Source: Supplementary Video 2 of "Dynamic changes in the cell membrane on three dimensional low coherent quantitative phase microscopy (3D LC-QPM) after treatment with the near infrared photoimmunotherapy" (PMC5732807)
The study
The authors treat cultured cells with near-infrared photoimmunotherapy, in which an antibody carrying the photoabsorber IR700 binds the cell and is activated by near-infrared light, and follow cell shape and volume by label-free 3D interference microscopy.

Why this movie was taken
It gives a side view of a HER2-expressing 3T3/Her fibroblast, adherent to a coated glass slide. Cells were incubated with trastuzumab-IR700 (10 µg/mL, 6 h), washed, and exposed to 700-950 nm light, for 64 s if this is Video 2 (the series used 48, 64 and 76 s). Imaging used light above 780 nm, which does not activate the treatment. Green is the 3D-rendered reflection interference signal from the unlabelled cell, not a fluorescent marker. Single panel; scale bar 20 µm. The frame interval, and whether frames before light exposure are included, are not stated.

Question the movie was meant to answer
Do the cell's shape, volume and surface change with this treatment, and if so how, when and where?

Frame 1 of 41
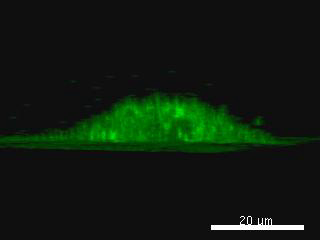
This HER2-expressing fibroblast is well spread and holds the low, domed profile of an adherent cell. Its body rises roughly 10 µm above the slide and tapers into thin margins that run out along the substrate, so adhesion and cortical tension still appear to hold it flat. In such a cell, the plasma membrane keeps ions and water in balance: pumps and channels offset the osmotic pull of trapped proteins and metabolites, while the actin cortex beneath resists deformation.

Trastuzumab-IR700 should be bound to HER2 on that membrane, with some probably internalised during the 6 h incubation. Other work indicates that near-infrared light alters IR700 and makes the antibody-receptor complexes aggregate, which is thought to damage the membrane. Water would then enter, and the cell would swell, bleb and burst. The movie tests whether volume and surface change that way.

For now, the upper surface is finely uneven but carries no large blebs. Reflection comes from refractive-index boundaries, so the grainy interior probably reflects organelles and vesicles; a weakly reflecting pocket about 4 µm across could be a vacuole or part of the nucleus. The shape suggests an intact cell, but whether illumination has already occurred cannot be told from this frame.

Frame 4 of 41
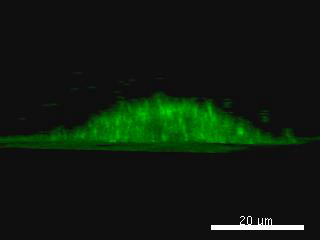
The fibroblast is holding its volume and its grip on the slide. The dome stays about 10 µm high and its thin margins keep their reach, so there is no sign yet of the net water entry expected if the membrane had become leaky. Either the cell has not been illuminated, or pumps and cortex are still coping with any damage.

Inside, the bright grains change position and strength from frame to frame, as moving organelles and vesicles would make them do, though interference speckle could contribute. The weakly reflecting pocket, still faintly present one frame later, can no longer be made out, so my suggestion that it was a vacuole or part of the nucleus now looks less secure.

Small projections come and go along one flank, some seeming separate from the cell. They could be ruffles, small blebs or drifting fragments. None persists or grows, so they are not evidence of progressive blebbing.

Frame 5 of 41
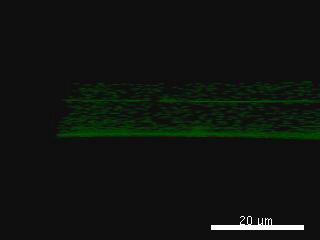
The fibroblast's state cannot be read at this moment, and this should not be taken as the cell bursting. Its dome and grainy interior vanish in one step, replaced by flat, parallel layers of weak speckle that run right across the field, and the slide signal changes too. A lysing cell would be expected to leave a swollen ghost, blebs or adherent remnants, and would not alter the glass around it, so the measurement itself has probably failed for this frame.

One plausible cause is the treatment light: its 700-950 nm band overlaps the imaging band above 780 nm and could swamp the interference signal. If so, the earlier frames show the cell before treatment, and its steady volume there would be a baseline rather than resistance to damage. A focus or stage disturbance could look similar. The test is whether the cell reappears, and whether it is then taller, rounder or blebbed.

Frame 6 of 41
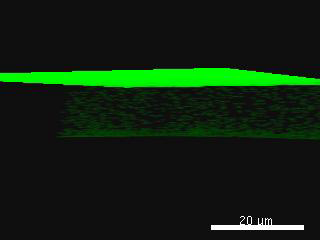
The fibroblast is still unreadable, so its volume, surface and attachment cannot be judged over this interval. A uniform, saturated sheet up to about 4 µm thick now lies above the layered speckle and runs past its edge. No swelling membrane or bleb would be expected to form such a flat, featureless slab, so it should not be read as the cell's upper surface or as released contents.

The continuing loss of signal fits my suggestion that the treatment light is swamping the detector, but a strong reflection after a focus or stage disturbance remains possible. If this is the exposure, IR700 on HER2 would be absorbing light now. Other work suggests that it then loses its water-soluble side groups, and the antibody-receptor complexes become hydrophobic, aggregate and strain the membrane. Any resulting leak, and the osmotic water entry after it, would be hidden here, so the cell's first response may be missed.

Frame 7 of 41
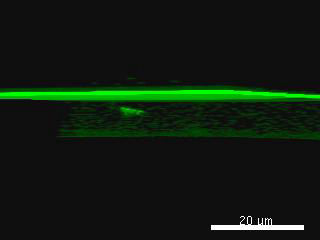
The fibroblast has not come back into view, so its swelling or blebbing still cannot be judged. The strong sheet has thinned to about 2-3 µm and its top sits roughly 4 µm lower, still flat across the whole field, while the layered speckle beneath keeps the same lower limit. A floor that stays put does not suggest that the whole slide is moving, so my treatment-light explanation still stands.

In earlier work on the same cells with this kind of microscope, the filter blocking light below 780 nm is taken out of the light path by hand for the exposure (PMC5354669), which would probably upset the interference signal. Companion movies at other light doses also lose their image at this early point, so the blank frames are probably the exposure.

A wedge about 5 µm wide has appeared just under the sheet, with a few faint flecks above it. It has no connection to a recognisable cell body, so it should not be called a bleb or expelled cytoplasm. The earlier work saw swelling within about half a minute of light, so water may already be entering, hidden from us.

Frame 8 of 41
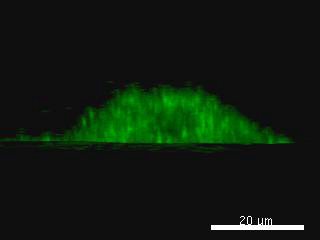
The fibroblast returns swollen: it is back as a single attached body, its roof now mostly about 11 µm above the slide against about 9.3 µm before the gap, with a peak near 12 µm and a side profile about a fifth larger. The earlier blank frames were therefore a failure of measurement, not a cell bursting apart. The slide surface lies at the same depth as before, so the gain is not a shifted depth reference.

Water entering through a membrane damaged by activated HER2-bound IR700 is the likely cause. Earlier work on these cells found the same rapid swelling after light, none in unlit cells, and none when dextran was added to hold water back (PMC5354669). The thin margins stay down, so swelling lifts the roof and steepens the shoulders rather than widening the base. Whether the membrane still holds back larger molecules cannot be seen.

The centre has also changed: it reflected at least as strongly as the flanks before the gap and is now about a fifth weaker. This could be a swollen, diluted nucleus, though that is a guess. The ragged surface carries no distinct rounded bleb.

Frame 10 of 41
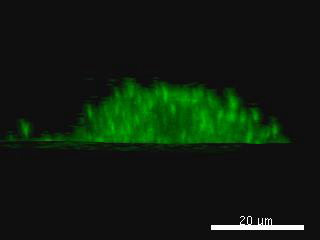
The fibroblast keeps swelling and has begun to bulge locally, mostly along one shoulder and out toward its margins. Its roof rises to nearly 12 µm, with a peak near 13.5 µm, and its side profile is now about 40% larger than before the gap. On the shoulder slope, which was nearly smooth, knobs about 2-3 µm wide rose one frame later and now stand taller, with notches between them. Another swelling, reaching about 5 µm above the slide, has grown on the thin margin on the opposite side. Unlike the fleeting projections before the gap, these persist and enlarge in place.

Blebs form where membrane detaches from the actin cortex, or the cortex gives way, and internal pressure pushes cytoplasm outward. Water entry through damaged membrane would supply that pressure, and earlier work saw blebs within about 3 minutes of light (PMC5354669). The authors' legend, however, says that the cell in this movie, if it is Video 2, ruptured without blebs first. On that reading, the membrane may already be torn and the knobs would be material or loose membrane pushed out afterwards; shape alone cannot decide.

The main margins remain essentially in place, so adhesion is holding while the surface gives way locally.

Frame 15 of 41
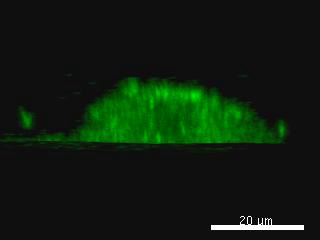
The fibroblast appears to shed one of its bulges while swelling slows. The tallest shoulder knob, about 3-4 µm wide, rises, separates from the body with a visible gap, then passes out of the imaged depth. This looks like a bleb pinching off and floating away, though a thin or out-of-plane stalk could still tether it. The body over the far margin has also lifted about 2 µm clear, so it too may be detaching.

The notches between the remaining shoulder knobs fill in, leaving a smoother, convex slope. Pressure from within, bleb retraction or slackening of a torn surface could each do this. The roof creeps up to about 12.5 µm. Only the departing knob reaches the imaging ceiling, so the slowing is real.

Inside, the grains now change much less between frames than they did before the gap, which suggests that organelle movement is slowing. The weakly reflecting centre persists, favouring a nucleus. Whether the membrane has ruptured cannot be judged: the cell does not collapse, but a tear that releases dissolved contents would leave no mark in an unlabelled profile, and the authors' legend reports rupture at this dose.

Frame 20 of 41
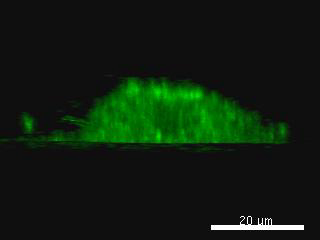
The fibroblast has reached a plateau: the roof levels off near 12.7 µm, with its peak near 14 µm, and the footprint barely changes. Most of the roof lies nearly 2 µm below the imaging ceiling, so swelling has really stopped or become very slow. The last broad knob on the blebbed shoulder sinks into the slope, which flattens slightly. Cortex reassembly and myosin contraction retract blebs in healthy cells, but a ruptured cell losing internal pressure could also let a knob subside, and the frames do not separate the two.

The interior keeps quietening: the grain pattern now barely changes from one frame to the next. In other work, fixed tissue loses such fluctuations and blocking myosin weakens them (PMC11223688). Failing transport therefore seems likely, which makes active bleb retraction the less comfortable explanation.

The small body over the far margin settles by under 1 µm and creeps slightly toward the cell, so it may be tethered, though slow sinking would look alike. At the opposite tip, a small bleb-like body persists and broadens against the slide. Thin streaks beside each flank last one frame and are too straight and brief to call membrane extensions. The standing dome shows attachment, not an intact membrane.

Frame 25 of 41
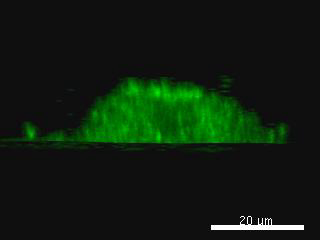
The fibroblast stays in its plateau: it neither swells further nor collapses, with its roof fixed near 12.6 µm, its peak near 14 µm and its main margins in place. The shoulder keeps its shape to within about half a micrometre. A leak balanced by pumps and cortex would give this, but so would a ruptured cell in which no osmotic difference remains to drive water in.

The interior has nearly stopped moving. Reflectors under the roof, in the core and near the base hold their positions, whereas the grain pattern was largely redrawn with each frame before the gap; only a slow drift remains. Because the deep interior has quietened along with the surface, fixed surface reflections cannot be the whole explanation, and reflections from the slide are no steadier than before. Loss of organelle transport through energy failure or a wrecked cytoskeleton is the likely reading, and fits a dying or dead cell.

The small body over the far margin has sunk nearly 2 µm and now sits on or just above the margin. A tethered bleb drawn down or a detached vesicle settling would both fit. The bleb-like body at the opposite tip persists without growing. Faint flecks above the shoulder could be a drifting vesicle; one-frame straight streaks extending below the slide are not cellular.

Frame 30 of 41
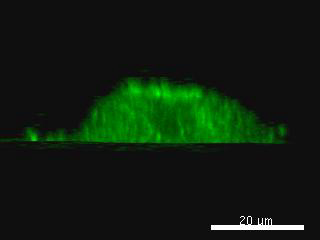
The fibroblast remains swollen and attached, with its roof, peak and footprint unchanged. An unchanging shape does not require a working cell: ion pumping, cortical resistance or resealing could hold it, but so could a permeable membrane through which salts and water have already equalised. The near-still interior favours the second. Earlier work on these cells found that water enters first, and that larger molecules cross only after later rupture (PMC5354669); nothing in this unlabelled movie reports that step.

The visible changes are in the peripheral bodies. The top of the body over the far margin drops nearly another 1 µm, and it now rests on the slide or thin margin, which fits a retracting bleb or a settled vesicle. At the opposite tip, the projection loses signal at its base and becomes a small rounded body just above the margin; it may be pinching off, or its neck may simply reflect weakly.

Strong reflectors under the roof and near the base still keep their places, and the weakly reflecting centre is unchanged, again favouring a nucleus. The flecks above the shoulder did not persist, weakening my drifting-vesicle suggestion.

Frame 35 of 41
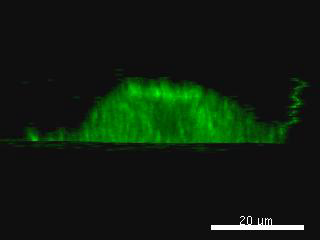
The fibroblast body holds its plateau: roof height, attachment, the weakly reflecting centre and the near-still interior are all essentially unchanged. It shows neither further swelling nor collapse, though membrane integrity remains unreadable.

The activity is at the tip, where a jagged column about 10 µm tall now rises from the margin. A fibroblast protrusion is unlikely to grow that fast, and a similar jagged reflector first appeared well away from the cell, then close to the tip, above it, and now just outside it. It is probably a small vesicle or debris particle wandering in the medium; because the depths are recorded one after another, its motion would be drawn as a zigzag. Similar jagged columns appear beside cells in the companion movies, including one standing clear of the cell before its blank interval, which favours passing particles over anything made by the dying cell. A membrane strand tethered at the tip is possible but less likely.

The rounded body at the tip loses its separate outline as this reflector arrives, and signal now fills the margin down to the slide. It may have merged back or been obscured, which weakens my suggestion of pinching off, though detachment remains possible. The opposite margin's small body stays settled.

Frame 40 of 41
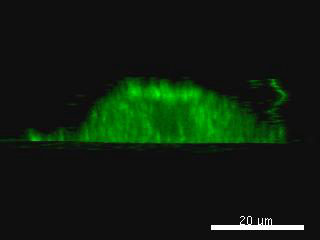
The fibroblast ends this interval still swollen and attached. Its roof stays near 12.7 µm, its margins have not retracted, and its weakly reflecting centre and inner reflectors keep their places. The cell has not collapsed, but that does not show that it is alive or sealed. The companion cell given the longest light dose, which the authors describe as burst by the end of exposure, also keeps a full dome. A ruptured membrane and stalled interior therefore remain compatible with this standing shape.

At the tip, the jagged reflector bends, almost vanishes, then returns about 4 µm closer to the cell. A particle wandering in and out of the imaged slice would do this, and similar columns occur away from cells in the companion movies. Its repeated return to the same margin keeps a tethered vesicle or loose membrane strand possible, although no attachment is clear. While the reflector is nearly absent, the margin beneath it is continuous down to the slide, so the earlier rounded body was probably drawn back or merged rather than merely obscured. The opposite margin's small body remains settled.

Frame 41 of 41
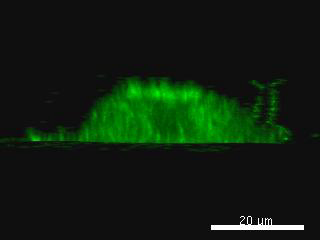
The fibroblast finishes the movie swollen and attached, with its peak still near 14 µm, its weakly reflecting centre in place and its interior almost motionless. Only the tip changes. A rounded outline about 3-4 µm tall now extends roughly 1 µm beyond the previous edge, with a strong reflector low inside it. This could be a new bleb, but the jagged reflector above runs almost into its rim, so a particle or strand looping past the margin fits as well. With no later frame, growth cannot be tested.

That reflector is now a nearly vertical column with a second, weaker one nearer the cell. Two columns suggest more than one particle or a folded membrane strand, so a single wandering particle is less likely.

Over the whole movie, the cell swells across and just after the unreadable gap, bulges at its shoulder and margins, loses one bulge, then falls still inside while its shape freezes. If the gap was the exposure, this fits osmotic swelling after membrane injury, followed by loss of cell activity. The authors report rupture at this dose; no collapse marks its moment here, and without a permeability dye it can be neither placed nor excluded.

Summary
A fibroblast keeps its volume by pumping ions, so that water stays in balance, while adhesions and the actin cortex resist deformation. Trastuzumab-IR700 bound to HER2 is thought to damage the membrane once lit, letting water in.

In frames 1-4 the cell is a low, adherent dome, its roof about 9.3 µm high, with a restless grainy interior. In frames 5-7 it cannot be read. This is probably the exposure: companion movies lose their image at the same point, for 2 frames at 48 s and 3 at 76 s, against 3 here. That suggests roughly 20-30 s per frame. At frame 8 the cell returns with its roof at 11.2 µm. By frame 10 knobs rise on one shoulder and the margins; by about frame 16 the roof levels off at 12.7 µm. One knob leaves the body at frames 11-14, and the others flatten by frame 20. The interior falls almost still between frames 8 and 22. Shape then holds to frame 41, while a jagged reflector, probably debris, passes beside the tip.

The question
Yes for shape and surface, and probably for volume. Roof height rises by about a third and the side-profile area by about 40% (frames 1-4 against 16-41), from a slide surface that stays at the same depth. Swelling starts within the hidden frames, lifts the roof and steepens the flanks rather than widening the base. Bulges form at one shoulder and the margins (frames 9-14).

True volume needs the third dimension, and there is no unlit cell here. Earlier work with this method found such swelling only after light, and not with dextran outside (PMC5354669). The authors' legend, if this is Video 2, says the cell ruptured without blebs first. The frames show bulges, no collapse and no clear moment of rupture. A standing dome is not evidence of an intact membrane: the 76 s cell, described as burst by the end of exposure, keeps its dome too.

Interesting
1. The interior stops moving. Frame-to-frame similarity of the core pattern rises from about 0.45 (frames 1-4) to 0.8 (frames 12-16) and 0.93 (frames 22-41), while the slide's reflections become no steadier. Both companion cells quieten too. Organelle transport probably fails after the swelling, through energy loss or cytoskeletal damage. High confidence in the quietening, moderate in the cause. Test: track mitochondria and lysosomes alongside an ATP sensor and a membrane-impermeant dye.

2. The centre changes in one step across the gap: at least as reflective as the flanks before, about a fifth weaker from frame 8 to the end. The nucleus may swell and dilute as early as the cytoplasm. Moderate confidence in the change, low in the cause. Test: combine a nuclear label with calibrated 3D refractive-index imaging, using unlit and hypotonic controls.

3. Shoulder knobs sink back while height holds (frames 13-20), just as the interior quietens. Either the cortex still retracts them, or pressure is lost through a tear. Low confidence in either. Test: image actin, myosin and leakage of a cytoplasmic fluorescent protein together, with and without myosin inhibition.

